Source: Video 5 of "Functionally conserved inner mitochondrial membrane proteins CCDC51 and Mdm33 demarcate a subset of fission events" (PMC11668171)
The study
The authors compare the yeast inner mitochondrial membrane protein Mdm33 with a human protein, CCDC51, and test what each does in mitochondrial shape and dynamics, using depletion, overexpression and live imaging in budding yeast and human cell lines.

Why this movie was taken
It is part of a live-imaging set on where Mdm33 sits within mitochondria over time. A wild-type Saccharomyces cerevisiae cell (W303 background) expresses GFP-Mdm33 from its own chromosomal locus (green) and mito-dsRed, a mitochondrial matrix marker (magenta); overlap of the two looks white. Single panel, single-plane spinning-disk confocal images. The cells were in exponential growth and mounted on an agarose pad, with no drug treatment mentioned. The printed clock runs from 0 to 116 s over 28 frames, about 4.3 s apart on average. Scale bar 3 µm.

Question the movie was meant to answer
How is Mdm33 distributed along mitochondria over time, and does its distribution have any relation to where and when mitochondria divide?

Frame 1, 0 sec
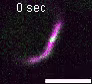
A yeast mitochondrion is a tubule with two membranes around a matrix, and its shape depends on a balance of fusion and division. From other work, the dynamin Dnm1 assembles on the outer membrane, often where the ER crosses, and constricts the tubule; how the inner membrane and matrix are divided in step is much less clear. Mdm33 is a candidate contributor: it sits in the inner membrane with coiled-coil segments in the matrix, excess Mdm33 fragments the network, and cells lacking it form lariat-shaped and hollow spherical mitochondria that still divide, but rarely [PMC4680886]. Expressed here from its own locus, GFP-Mdm33 should report its distribution at near-native levels, while mito-dsRed shows whether the matrix stays continuous.

At the start, the matrix forms one unbroken, curved tubule about 4 µm long, probably following the cell cortex. Mdm33 lines the whole tubule but unevenly: one focus partway along is at least twice as bright as the stretches beside it, yet holds only about a third of the visible protein. Mdm33 has therefore probably assembled locally or been retained in an inner-membrane domain, while a larger pool stays spread out. Matrix signal continues on both sides of the focus with no resolvable gap, so division is not evident. The fading tubule ends may simply leave the focal plane. Whether this focus marks a future division site remains open.

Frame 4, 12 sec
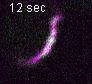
The mitochondrion stays a single continuous tubule while it flexes, and Mdm33 alternates between looser and tighter arrangements along it. At 4 s the protein lies in three patches about 0.7-0.9 µm apart, with the middle one only slightly the brightest; by 8 s one focus dominates again, about half a micrometre from its starting place, and by 12 s it is back near that place. The focus is probably carried by the bending tubule, although without a fixed landmark on the organelle, some sliding within the inner membrane cannot be excluded. Because a focus returns to much the same part of the tubule, a preferred site is likelier than chance clustering, but its protein does not look fixed there.

By 12 s, Mdm33 again extends along neighbouring stretches. This could be redistribution, but changing focus along a thin, moving tubule could look the same. One arm's matrix signal dims sharply at 4 s, together with its Mdm33, and recovers by 12 s, which fits that arm leaving and re-entering the focal plane better than division and rapid refusion. No lasting matrix gap forms at the Mdm33 focus, so enrichment there has not been followed by division so far.

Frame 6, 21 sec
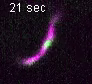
Mdm33 gathers from a loosely spread pattern into one compact assembly within about 9 s. The signal that extended along the tubule at 12 s gives way at 17 s to a bright stretch a little under 1 µm long, and by 21 s the assembly has shortened to about 0.7 µm. About two-fifths of the visible Mdm33 now lies there, twice the share of matrix signal at the same place; the rest is spread thinly apart from a patch about half as bright near one end. The earlier spreading was therefore transient. Lateral diffusion within the inner membrane followed by capture, perhaps through coiled-coil interactions between Mdm33 molecules, could probably act this fast, though an assembly coming into sharper focus would also look more compact.

Matrix signal runs through the focus with little or no dip, so the assembly forms before any matrix thinning can be seen. Mdm33 sits slightly toward the tubule's convex side, but by less than 0.1 µm and by much the same amount elsewhere, so tubule movement between the two channels' exposures probably explains it. This is an enriched site on a continuous tubule, and nothing yet shows constriction.

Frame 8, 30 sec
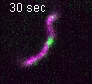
The Mdm33 assembly holds together for another 9 s while the mitochondrion bends around it. One arm swings into a hook, turning the simple arc into an S, and the focus now sits at the junction between the arms. Pulling on the tubule, perhaps through actin or ER contacts, probably drives this; a thinned, flexible neck at the focus could favour bending there, but the frames cannot show that.

Mdm33 increasingly dominates over mito-dsRed at the focus, and by 30 s the matrix beside it in the hooked arm is dimmer. This dimming extends over nearly a micrometre, so tilt out of focus explains it at least as well as constriction. Faint matrix signal still reaches the focus, and division is not evident. Weak Mdm33 elsewhere is often shifted the same way, even inside the hook at 25 s, so the earlier convex-side placement may be a channel offset. A smaller Mdm33 patch appears near the hooked tip at 30 s; its persistence is untested.

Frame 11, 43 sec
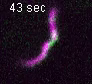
The matrix now narrows or breaks at the Mdm33 site, the strongest sign of constriction so far. At 34 s the assembly overlaps the end of the lower arm's bright matrix, and the matrix is already weak just beyond it on the other arm's side. By 38 s mito-dsRed drops sharply over a few tenths of a micrometre between two blunt, slightly offset arm ends, and this weak zone persists at 43 s. The hooked arm straightens meanwhile and its matrix brightens right up to the junction, so its dimming at 30 s was probably tilt.

Mdm33 changes from a compact focus to a dimmer, elongated one. At 38 s it mostly caps the straightened arm, on the opposite side of the weak zone from 34 s, with a faint tail toward the other arm; by 43 s it spans the zone. Stretching of the neck or partial disassembly could explain this, as could defocus. Mdm33 bridging the arms suggests inner membrane may still connect them, but unresolved neighbouring ends would look similar. With the outer membrane unlabelled and faint matrix possibly remaining, complete division is unproven. A weaker Mdm33 patch recurs in the straightening arm at changing positions, so minor assemblies also form away from the constriction.

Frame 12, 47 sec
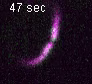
Mdm33 withdraws from the weak matrix zone within about 4 s, while the matrix interruption remains. The elongated signal that joined the arms at 43 s falls to less than half, and Mdm33 now lies along the last half micrometre or so of both arms at similar strength, with a small cap reaching to the upper arm's end and the lower arm's share set slightly back from its own end. Total Mdm33 falls no more than total matrix signal, so the protein has mostly spread into both arms and has not been lost. Both arms are bright in mito-dsRed right up to the junction, so simple defocus explains the lost bridge poorly. The assembly may have come apart and dispersed to either side, as could happen if a stretched inner-membrane neck thinned or broke.

The matrix has now been weak at this site in three successive frames, which strengthens the case for division of the matrix compartment. Yet the arms have realigned into one arc, a few tenths of a micrometre apart at most, near the resolution limit. A very thin neck, or outer membrane still joining them, remains possible; clear separation would be the better test.

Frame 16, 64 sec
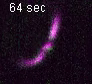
The two arms now behave increasingly like separate mitochondria, which strengthens the case that the matrix has divided. At 51 s they almost touch, with weak Mdm33-rich signal between them, but from 55 s a dark gap of a few tenths of a micrometre reopens and is deepest at 60 s. By 64 s the lower arm's end has swung and kinked into a short knob while the upper arm stays nearly straight. Such independent bending fits a lost mechanical link, though a thin, flexible outer-membrane tether could allow it too. It comes roughly 26 s after the matrix first narrowed; in other work on wild-type yeast, ER-linked constrictions resolve into separate tips within 15-60 s [PMC3654481].

Mdm33 favours the upper arm's new end at first, as a cap at 55 s, when that end is richer in Mdm33 relative to matrix than the facing one. By 60 s only a small focus remains there, and the strongest Mdm33 in the field lies in the lower arm, a few tenths of a micrometre behind its end. By 64 s the cap has faded to a pale tip and Mdm33 also gathers beside the knob. Both parts therefore carry Mdm33, and the early bias toward one end is brief. The sideways position at the knob is probably partly motion between exposures. The matrix thins behind the knob in this one frame, which tilt could explain.

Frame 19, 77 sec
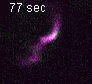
The two arms come back together, so the case for complete division is not yet secure. By 68 s matrix signal largely fills the former break, but a shallow dip, about a third below the signal on either side, still marks it; at 73 s a deeper, narrow notch separates the upper arm from the knob. The ends have probably come back into contact or overlapped along the line of sight, since the junction never quite disappears. Rapid refusion is possible, as is a thin neck that never broke. Because both arms carry the same matrix marker, closure of the gap cannot show that their contents mix.

By 77 s the upper bright stretch bends sharply while more than a micrometre of the lower arm turns dim and diffuse, probably by leaving the focal plane. The bright stretch ends about as far along the tubule as the notch lay at 73 s, so its end is probably the old junction, but this step in brightness is not evidence of a new division.

Mdm33 does not rebuild its dominant focus as the gap closes. At 73 s it is strongest a little way back from the upper arm's end, with weak signal reaching that end; by 77 s it overlaps bright matrix at the bend, a modest regathering.

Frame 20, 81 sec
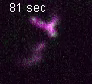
The mitochondrion is now in two well-separated parts, which swings the evidence back toward division and makes the closing of the gap at 68-77 s more likely contact or overlap than lasting refusion. A dark gap of about 0.7 µm, wider than any before, lies between the bright upper part and the dim lower segment, and matrix signal in it falls almost to background. The lower segment was already dim at 77 s, so a thin link out of focus cannot be excluded, nor can the break be matched with certainty to the original Mdm33 site.

The upper part has become three-armed within about 4 s. The bright stretch beyond the bend probably swung upward by more than a micrometre, leaving a short stub where the bend had been. If so, the old end that faced the break is now the side arm's tip, and its free swing is good evidence that it was detached. A tubule crossing over or entering the focal plane would look similar, so a true branch made by fusion is unproven.

Mdm33 is strongest at the junction of the three arms, also caps the stub facing the gap, close to where it lay at the 77 s bend, and marks the far tip of the side arm. It is thus enriched at the junction and at free-looking ends; only the side-arm patch could plausibly be a remnant of the original assembly.

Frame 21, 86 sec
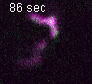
The upper mitochondrion now looks mostly like a single bent tubule. Its junction has moved up by nearly half a micrometre, toward the place where the upward arm fades out of the plane, so that arm may be hidden or folded in, and its disappearance does not decide between a branch and a crossing tubule. The gap-facing end barely moves meanwhile, and the short stub has lengthened to about 1 µm. Pulling along the cell cortex could do this within 4-5 s.

The dark matrix gap persists, narrowed to about half a micrometre, and the lower segment keeps its shape while the upper one bends. This modestly supports two separate mitochondria, but the lower segment's dimness still leaves room for an unseen tether.

Mdm33 is strongest at the bend, over bright matrix, and extends down to the gap-facing end, where it lies along the outer edge. It remains on the side arm too, more evenly spread and with only a weak patch near the far tip. Mdm33 on the side arm is displaced as well, so motion between exposures may explain part of the offset. The bend and junction therefore hold Mdm33 better than any free end does, and a link to the original focus remains unproven.

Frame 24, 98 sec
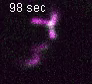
Mdm33 builds up at the arm junction, where it was already strongest, more than at the gap-facing end. By 90 s a compact focus sits just below the junction, about 0.7 µm from that end; by 94 s it is centred on the junction itself and brighter, and at 98 s it is still there with weaker signal running down the arm. Between the junction and a bright matrix stub, the downward arm's matrix dips by about a third. This recalls the first site before its matrix broke, but the Mdm33 peak lies over the brighter junction, a few tenths of a micrometre from the dip, and matrix signal reaches across, so this is at most a weak candidate for a second constriction. Lateral diffusion and recapture could probably build the focus this fast; overlap of tubules at the junction would also brighten it.

The three-armed shape returns at 94 s and is clearer at 98 s, so it is a recurring feature. A real branch and a crossing tubule both remain possible.

The stub stays separate from the lower segment, which brightens by 98 s without a visible matrix bridge. That modestly strengthens the case for lasting division.

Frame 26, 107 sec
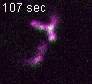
Mdm33 redistributes among sites without completing a division at the one suggested at 98 s. By 103 s the matrix dip between the junction and the downward arm is shallower, and by 107 s shallower still, which weakens the reading of a second constriction there. Mdm33 at 103 s instead dominates a stretch of the side arm, with some at the gap-facing tip. By 107 s it is again strong at the junction, while the side-arm patch persists more weakly beside continuous matrix. Exchange between assemblies through the inner membrane is possible, but focus changes could also make separate, stable assemblies brighten in turn. Mdm33 is displaced toward the same side on the side arm, tip and lower segment, so motion between exposures probably explains much of the offset.

The three arms stay joined through 107 s, but they do not move as a rigid unit: the junction creeps toward the gap-facing end, shortening the downward arm from about 1 µm to about 0.8 µm. A branch point whose membrane flows along the tubule, or a second tubule sliding across it, would both do this. The lower segment comes to within about 0.3 µm of the downward arm's tip, yet a dip remains between them, so proximity is not evidence of refusion.

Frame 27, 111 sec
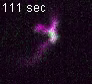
Mdm33 gathers again into one dominant assembly within about 4 s, now covering the junction and nearly all of the short downward arm. About 70% of the upper mitochondrion's Mdm33 lies within half a micrometre of its peak, up from about half at 107 s, while the total in that mitochondrion and the local share of matrix barely change. The side-arm patch seen at 107 s is almost gone although that arm's matrix stays visible, so redistribution through the inner membrane explains this better than simple defocus. The junction has slid further toward the gap-facing end, leaving a downward arm of roughly 0.7 µm, so movement of the branch point, overlap or tilt could still help concentrate the signal. Mdm33 bulges into the angle between arms, with a faint patch on the opposite side; one uniform shift between exposures would not explain both.

Mito-dsRed still overlaps most of the assembly, so enrichment here again comes without evident division. The lower segment dims, probably leaving focus, yet its faint end now meets the downward arm, with no dip in matrix signal between them. Contact, overlap or a thin link are all possible, and refusion remains unproven.

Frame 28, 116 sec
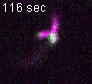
Mdm33 stays gathered in one assembly at the junction and the gap-facing end through the last frame. The upper mitochondrion's two long arms are now brighter in mito-dsRed, yet carry little Mdm33 apart from a faint trace at the side arm's tip. This makes real local enrichment more convincing than selective defocus. The assembly again bulges into the angle between arms and overlaps matrix in the short stub, so it could sit at an end, a branch or a sharp bend.

The lower segment fades almost completely while the upper mitochondrion brightens. They are probably moving separately in depth, which modestly supports separation. The near-contact at 111 s leaves no visible bridge, though a link out of focus remains possible.

Over the movie, Mdm33 forms mobile, reassembling foci. One preceded a probable matrix division by tens of seconds; later ones did not visibly lead to division. Enrichment alone therefore does not predict division here, and one event cannot establish cause.

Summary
A yeast mitochondrion is a two-membraned tubule remodelled by fusion and division. From other work, Dnm1 constricts the outer membrane; how the inner membrane divides is less clear. Here the inner-membrane protein Mdm33 lines the tubule and forms mobile, uneven assemblies. One focus, holding about a third of the visible protein, sits partway along a continuous matrix tubule at 0 s. It loosens at 4 and 12 s, compacts by 21 s and dominates over mito-dsRed by 30 s. Matrix signal weakens beside it at 34 s and drops sharply from 38 s. Mdm33 spans the weak zone at 43 s, then withdraws into both arms by 47 s, favouring one new end until about 55 s. The two arms bend independently by 64 s, appear to touch or overlap at 68-77 s, and are clearly apart at 81 s, when one end has probably swung away. Matrix division is therefore probable, though an unseen tether or brief refusion remains possible. Mdm33 then builds up at the upper mitochondrion's three-armed junction (81-98 s), redistributes (103-107 s), and concentrates at the junction and gap-facing stub (111-116 s).

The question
The movie answers this partly. The distribution is clear: Mdm33 concentrates in one or a few changing foci above a dispersed pool (0, 21, 30, 98 and 116 s). The relation to division is suggestive. The dominant focus occupies the future break from at least 21 s, and probably from 0 s, before the matrix weakens there at 34-47 s; separation is clearest at 81-98 s. That timing fits Mdm33 marking or helping prepare a division site. A second cell in the same set (Video 4) looks similar: a focus forms at the future break tens of seconds before the matrix separates and loosens as it does. However, the gap largely fills at 68-77 s, the lower segment meets the stub again at 111 s, the outer membrane is unlabelled, and the plane is single. Later assemblies, as compact as the first, lead to no visible division before filming ends. Such single events cannot show that Mdm33 predicts or causes division.

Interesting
First, Mdm33 leaves the weak matrix zone within about 4 s (43-47 s) and spreads into both arms with little loss overall; one end is richer at 55 s, but not at 60 s. This could mean that the assembly comes apart as the inner membrane splits. Confidence is moderate for the dispersal, low for the mechanism. Faster volumetric imaging with inner- and outer-membrane markers and Dnm1 would order the steps.

Second, about 70% of the upper mitochondrion's Mdm33 gathers at the stub and junction while the long arms keep their matrix signal but hold little Mdm33 (111-116 s). It may favour curved membrane, branch points, ends or contact sites. Confidence is moderate to high for enrichment, low for the cause, because motion between exposures affects fine placement. Photobleaching or photoactivation, coiled-coil mutants and an ER marker would test exchange, self-assembly and contacts.

Third, a three-armed shape appears after separation (81 s, 94-116 s), and its junction slides about half a micrometre toward the gap-facing end. It could be a fusion-made or mobile branch, or a crossing tubule; confidence is low. Three-dimensional super-resolution, with matrix photoactivation in one arm, would test continuity.

